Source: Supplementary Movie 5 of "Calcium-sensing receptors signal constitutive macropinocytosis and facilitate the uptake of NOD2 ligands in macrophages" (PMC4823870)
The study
The authors use primary human macrophages, grown from blood monocytes, to ask how cells take up large gulps of fluid (macropinocytosis) without added growth factor, and what extracellular calcium, the calcium-sensing receptor (CaSR) and lipid signalling have to do with it.

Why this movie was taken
It follows a lipid signal in a living cell exposed to NPS2143, a CaSR antagonist (10 µM), added immediately before filming began; there is no pre-drug period in the movie. A companion movie shows cells without the drug. The cell was transfected with PH(Akt)-GFP, a probe that binds the lipid PtdIns(3,4,5)P3; grey level is the GFP signal, brighter where there is more probe. Single panel, greyscale, live spinning disc confocal microscopy in calcium-containing medium. One image every 15 s for 10 min (40 frames, played at 7 frames per s). No clock or scale bar is visible in the frames supplied, and no scale is stated for this movie.

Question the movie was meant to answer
After NPS2143 is added, do the distribution of the PtdIns(3,4,5)P3 probe and the shape of the cell surface change, and if so when, where and how?

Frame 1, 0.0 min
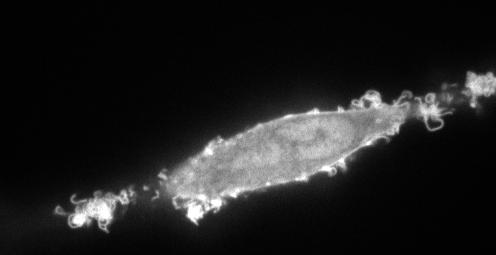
This human macrophage drinks constitutively: actin pushes its plasma membrane out into thin sheets, or ruffles, and some of these curl, close and pinch off as fluid-filled macropinosomes. PI3-kinase makes PtdIns(3,4,5)P3 in the ruffling membrane; in mouse macrophages this lipid signal is required to seal the cup, whereas ruffles can form without it (PMC8355319). The study asks whether extracellular calcium, sensed by the G-protein-coupled receptor CaSR, keeps the signal running without growth factor; NPS2143 should block that input.

At the first time point the cell still carries an extensive set of ruffles. PH(Akt)-GFP concentrates in curled ribbons and loops massed at both ends of the spindle-shaped cell, with smaller tufts along its flanks, so PtdIns(3,4,5)P3 is probably focused there. Some of the excess could simply be folded membrane stacked in the optical section, as there is no separate membrane marker. The loops are probably ruffles cut in cross-section, some perhaps forming cups; a single plane cannot show which are sealed. The outlying clusters probably connect to the body through thin processes outside the focal plane. Unbound probe fills the cytoplasm and apparently the nucleus, a reserve that can bind or receive probe as the lipid changes. The undrugged companion movie appears to show this same cell shortly before: its last image matches the nucleus and the ruffle clusters seen here, so it can serve as the missing baseline.

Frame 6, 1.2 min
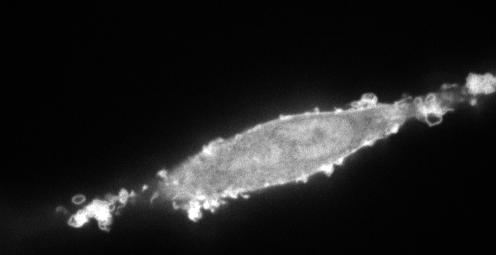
The macrophage is pulling in its ruffles faster than it replaces them, while PH(Akt)-GFP stays concentrated in what remains. Along both flanks near the narrower end, curled ribbons shorten and fold back. One arched ruffle collapses onto the surface within the first half minute, and those beside it become compact bright knobs. Loops in the neighbouring cluster shrink more gradually, and no large new ruffle clearly emerges.

Actin-driven extension is probably weakening while retraction continues, so membrane crumples together. Bright knobs need not mean more PtdIns(3,4,5)P3, because folding packs more probe-bearing membrane into one spot. Retained probe suggests that the lipid has not been broadly lost yet. Ruffles also turn over normally, but this is more than turnover: the cell's outline shortens by about 11% here, whereas in the undrugged companion movie it never falls by more than about 5% in the same span. Early CaSR block fits this.

At the far end of the opposite process, a hooked ruffle becomes a ring by 0.2 min and then persists. It could be a closing cup or a fold cut in cross-section; its sealing and uptake are unproven.

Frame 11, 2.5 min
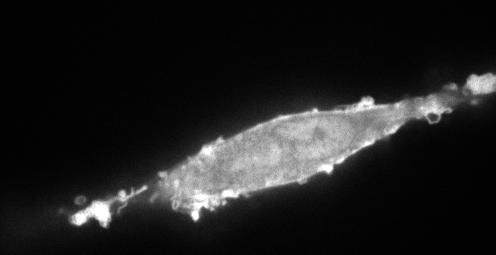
The macrophage keeps losing surface relief, but more slowly than in the first minute. Small tufts along both flanks sink into a smoother margin, and the loops near the narrower end merge into a low mass, leaving one distinct ring. No large replacement ruffle appears, so protrusion is probably failing to keep pace with retraction. PH(Akt)-GFP still marks the cell edge and the remaining folds, so shape is changing without clear global loss of PtdIns(3,4,5)P3.

On the opposite process, separate spots join into a thin, nearly straight strand by 2.0 min, with a side branch. Its body-facing tip barely moves while the gaps fill, so this is more likely a tether left by collapsing ruffles, or settling into focus, than new outgrowth. It supports the earlier idea that thin processes link the outlying cluster to the body.

The ring beyond that cluster shrinks and dims in place. It may be losing the lipid or leaving the focal plane; uptake remains unproven.

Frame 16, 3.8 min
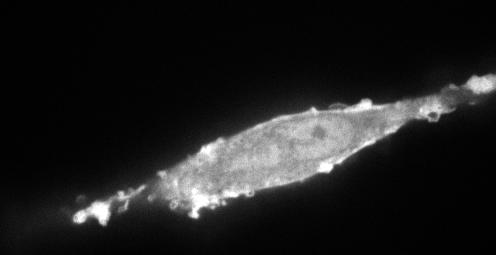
The macrophage has settled into a low-relief state in which small folds still rearrange but no broad ruffle emerges. Near the base of the process that carries the strand, separate ribbons crowd into a more compact bright mass, and a low bump on the same flank flattens. The ring near the narrower end persists, but its opening narrows and the spur beside it shortens. This could be cup closure, but simple collapse fits the general retraction as well.

Membrane movement has not stopped: beside the knob on the opposite flank, a thin arch gradually lifts from the surface, and a small loop forms on the other flank from about 3.2 min. Some local actin remodelling or membrane slack probably remains.

The strand holds its position while its hanging side branch curls, supporting a tether rather than outgrowth. PH(Akt)-GFP remains at the edge and in folds without an obvious cytoplasmic rise, so PtdIns(3,4,5)P3 has probably not been lost globally.

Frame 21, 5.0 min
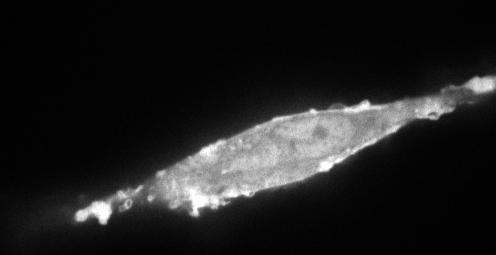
The macrophage's surface keeps flattening slowly, yet a small piece of membrane can still curl up. The side branch hanging from the strand bends into a hook by 4.2 min, then an open C, and by 4.8 min a ring around a dark centre, which persists. Residual actin remodelling could drive this, or slack membrane could be recoiling as tension falls. It resembles a cup closing, but one optical plane cannot show sealing, and the ring does not move into the cell.

Elsewhere folds are lost. A small ring at the base of that process fills in and blurs into the margin, the ring near the narrower end becomes lower with a slit-like opening, and the knobs on both flanks shrink or spread along the edge. None is visibly followed inward as a vesicle, so collapse explains them more simply than uptake.

PH(Akt)-GFP still marks the edge and the compact masses, so protrusion is failing without evident global loss of PtdIns(3,4,5)P3.

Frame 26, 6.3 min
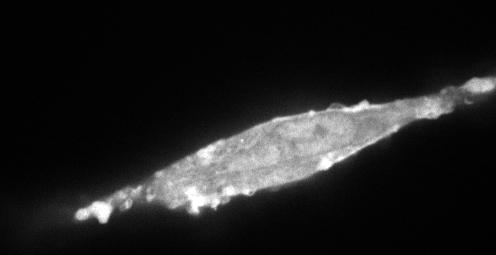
The macrophage stays in its low-relief state, now mostly consolidating old folds, and no broad ruffle emerges. At the base of the process carrying the strand, the main mass of folded membrane holds its place while the fringe beside it gathers into a few stubby knobs. The slit-like ring near the narrower end flattens into the margin by 6.3 min; no vesicle is seen moving inward from it, which favours collapse over uptake.

Small membrane movements continue. A spot between the strand and the body stretches into a small V or loop from about 5.5 min, and a thin thread under the neck of the narrower end curls into a hook by 6.3 min. The hanging ring persists, its centre less clear. Weak actin activity or slack membrane could explain these. Inside the cell outline, one tiny probe-bright dot creeps toward the strand-bearing process and fades by about 6 min, while another stays put near the opposite flank. They could be small endosomes or folds on the upper surface, and neither is traced to a closing cup.

PH(Akt)-GFP remains in the compact folds. Patches on both flanks now sit or spread slightly inside the margin, probably folds settling onto the surface, but the nuclear outline also softens, so a small focus shift could contribute. PtdIns(3,4,5)P3 loss is still not evident.

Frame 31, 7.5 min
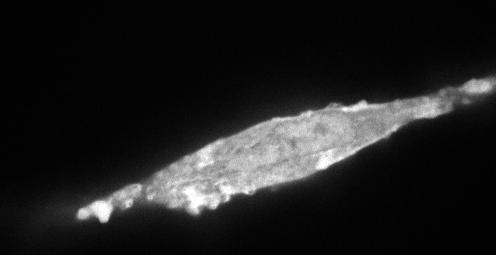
The macrophage keeps tidying collapsed membrane rather than extending it, and no broad ruffle returns, while PH(Akt)-GFP begins to fade from some of the old folds. At the base of the process carrying the strand, a pointed knob rounds into a blunt lobe by about 7.0 min, and its neighbours become tiny scalloped loops. The hook under the neck of the narrower end shrinks to a spot, and the small V beside the strand shortens. Their retreat suggests brief residual movement or slack recoil, not recovering protrusion. The hanging ring fills in without visible inward travel, so uptake remains unsupported.

Within the outlying process, separate folds merge into a smoother strip. The flank patches persist with clearer inner borders, probably as folds lying flat on the cell. From about 6.5 min the patch on the flank opposite the main mass loses roughly a quarter of its excess over the cell body, and the cluster beyond the narrower end also dims, whereas the main basal mass barely changes. This is the first hint that PtdIns(3,4,5)P3 may be falling locally. The nuclear outline fades while fine dark streaks appear, so the optical plane has probably shifted; that, or unfolding membrane, could also soften the patches.

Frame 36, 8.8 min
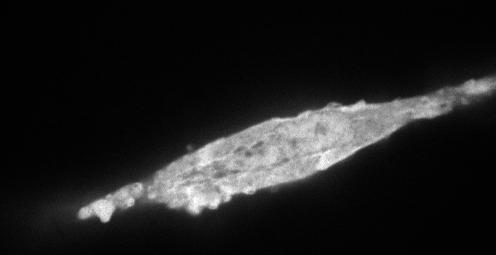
The macrophage now holds its collapsed shape almost unchanged, but PH(Akt)-GFP drains quickly from the old folds. The mass at the base of the strand-bearing process keeps its scalloped outline while dimming relative to the cell body, as do the patches on both flanks and the far cluster; the share of the cell's signal held in probe-rich membrane roughly halves, from about 7.5% to 4%. The cell's total signal stays steady, and uniform bleaching would not readily lower this contrast. The earlier hint that PtdIns(3,4,5)P3 is falling is therefore stronger, because the dimming now reaches every fold cluster, though unfolding membrane could spread the probe too.

A focus shift remains an alternative: from about 8.0 min, elongated dark areas deepen in the cytoplasm and bright lines sharpen along the cell axis. The dark areas are probably probe-excluding organelles or surface grooves entering the plane. They have no visible origin in a closing cup, so they are not evidence of macropinosomes.

Beside one flank, a faint spot appears at 8.5 min and strengthens by 8.8 min, perhaps a small protrusion tip. No broad ruffle returns.

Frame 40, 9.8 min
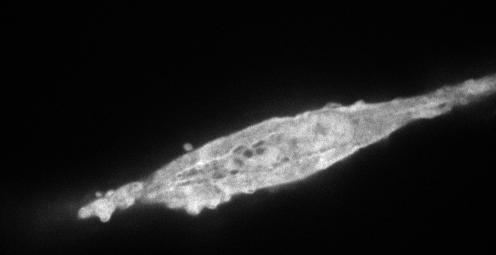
The macrophage ends the movie still collapsed, with no broad ruffle returning, and PH(Akt)-GFP evens out further between old folds and cell body. The flank patch near the nucleus fades into its surroundings and the mass at the base of the strand-bearing process stands out less, strengthening the case for local PtdIns(3,4,5)P3 loss, although unfolding or focus could contribute.

The faint spot beside the flank becomes a distinct round bead, and a smaller one appears beside the outlying cluster from about 9.0 min. They could be small blebs or protrusion tips, but both may be entering focus, as the neck joining that cluster to the body also fills in.

Several dark areas near the nucleus are now rounder and sharply bounded, so those are more likely vacuoles or other probe-excluding organelles than surface grooves. They could include older macropinosomes, but none was seen forming.

Ruffle loss thus preceded any visible probe loss by minutes, though the brightest folds sat near the top of the grey scale until about 7 min, which could hide an early fall. In the undrugged companion movie, which appears to show this same cell, the ruffles last the full 10 min and still hold bright probe at the end, so ordinary turnover does not explain this outcome and NPS2143, or the act of adding it, probably does.

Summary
In macrophages, PI3-kinase makes PtdIns(3,4,5)P3 in ruffling membrane, where it is needed to seal fluid-filled cups; in mouse macrophages ruffles can form without it (PMC8355319). At 0.0 min, this macrophage carried many curled ruffles at both ends and along its flanks, enriched in PH(Akt)-GFP. Ruffles shortened and folded back within the first minute without adequate replacement, and by 2.5 min most had become compact knobs and masses. Small rearrangements continued: a side branch curled into a ring by 4.8 min, and loops and hooks came and went until about 7.5 min, but no broad ruffle returned. Rings filled in or flattened without a vesicle being followed inward, so collapse explains them better than uptake. The probe stayed concentrated in the folds for about 6 min, began to fade from some of them at about 6.5 min, and drained quickly from all of them after 7.5 min. Rounded dark compartments became clear near the nucleus late on. Weakened actin-driven protrusion with continuing retraction probably explains the shape change; actin was not imaged.

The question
Largely yes. The change in shape is clear: ruffles collapse along the flanks and at both ends, with about 70% of the shortening of the cell outline done by 2.5 min, and the low-relief surface persists to 9.8 min. The probe first redistributes with the membrane, from loops into compact masses. The share of signal in probe-rich membrane is still about 11% at 2.5 min, as at the start, then drifts to about 7.5% at 7.5 min and falls to about 2% at the end, consistent with PtdIns(3,4,5)P3 loss. Total signal stays steady, so bleaching is not the cause. Unfolding membrane and a focal shift could contribute, and there is no membrane marker to separate them. The undrugged companion movie appears to show this same cell shortly before. Over the same 10 min its outline did not shorten, ruffles kept turning over, and its probe-rich share declined more modestly, from about 22% to a steady 13%. Normal turnover therefore does not explain the collapse, and NPS2143 probably does; one cell without a vehicle addition cannot prove it.

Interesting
Ruffles collapse minutes before probe contrast falls. When PI3-kinase itself was inhibited in mouse macrophages, the same kind of probe left the ruffles immediately, many ruffles receded, and ruffling resumed within 10 min (PMC8355319). Here the probe lingers and ruffling has not returned by 9.8 min. The drug may therefore stop protrusion by a route that does not require bulk PtdIns(3,4,5)P3 loss, or crumpled, near-saturated folds may hide an early fall. The visible order is clear, the mechanism uncertain. Test with unsaturated ratiometric volumetric imaging of the probe, a neutral membrane marker and an actin reporter, plus PI3-kinase inhibition and vehicle.

Rounded probe-excluding compartments sharpen near the nucleus by 9.8 min, and are not evident in the companion movie of this cell. They could be older macropinosomes, swollen endolysosomes or lipid droplets; I am fairly confident they are compartments, but they may only have entered focus. Fluid dextran loaded before the drug, lysosome and lipid-droplet dyes, and z-stacks would distinguish these.

Small round beads appear beside one flank and the outlying cluster from 8.5 to 9.8 min. They could be blebs, protrusion tips or retraction remnants, suggesting altered membrane–cortex attachment. Confidence is low, because focus could reveal them. Test with volumetric imaging of membrane, actin and ezrin, and with myosin inhibition.

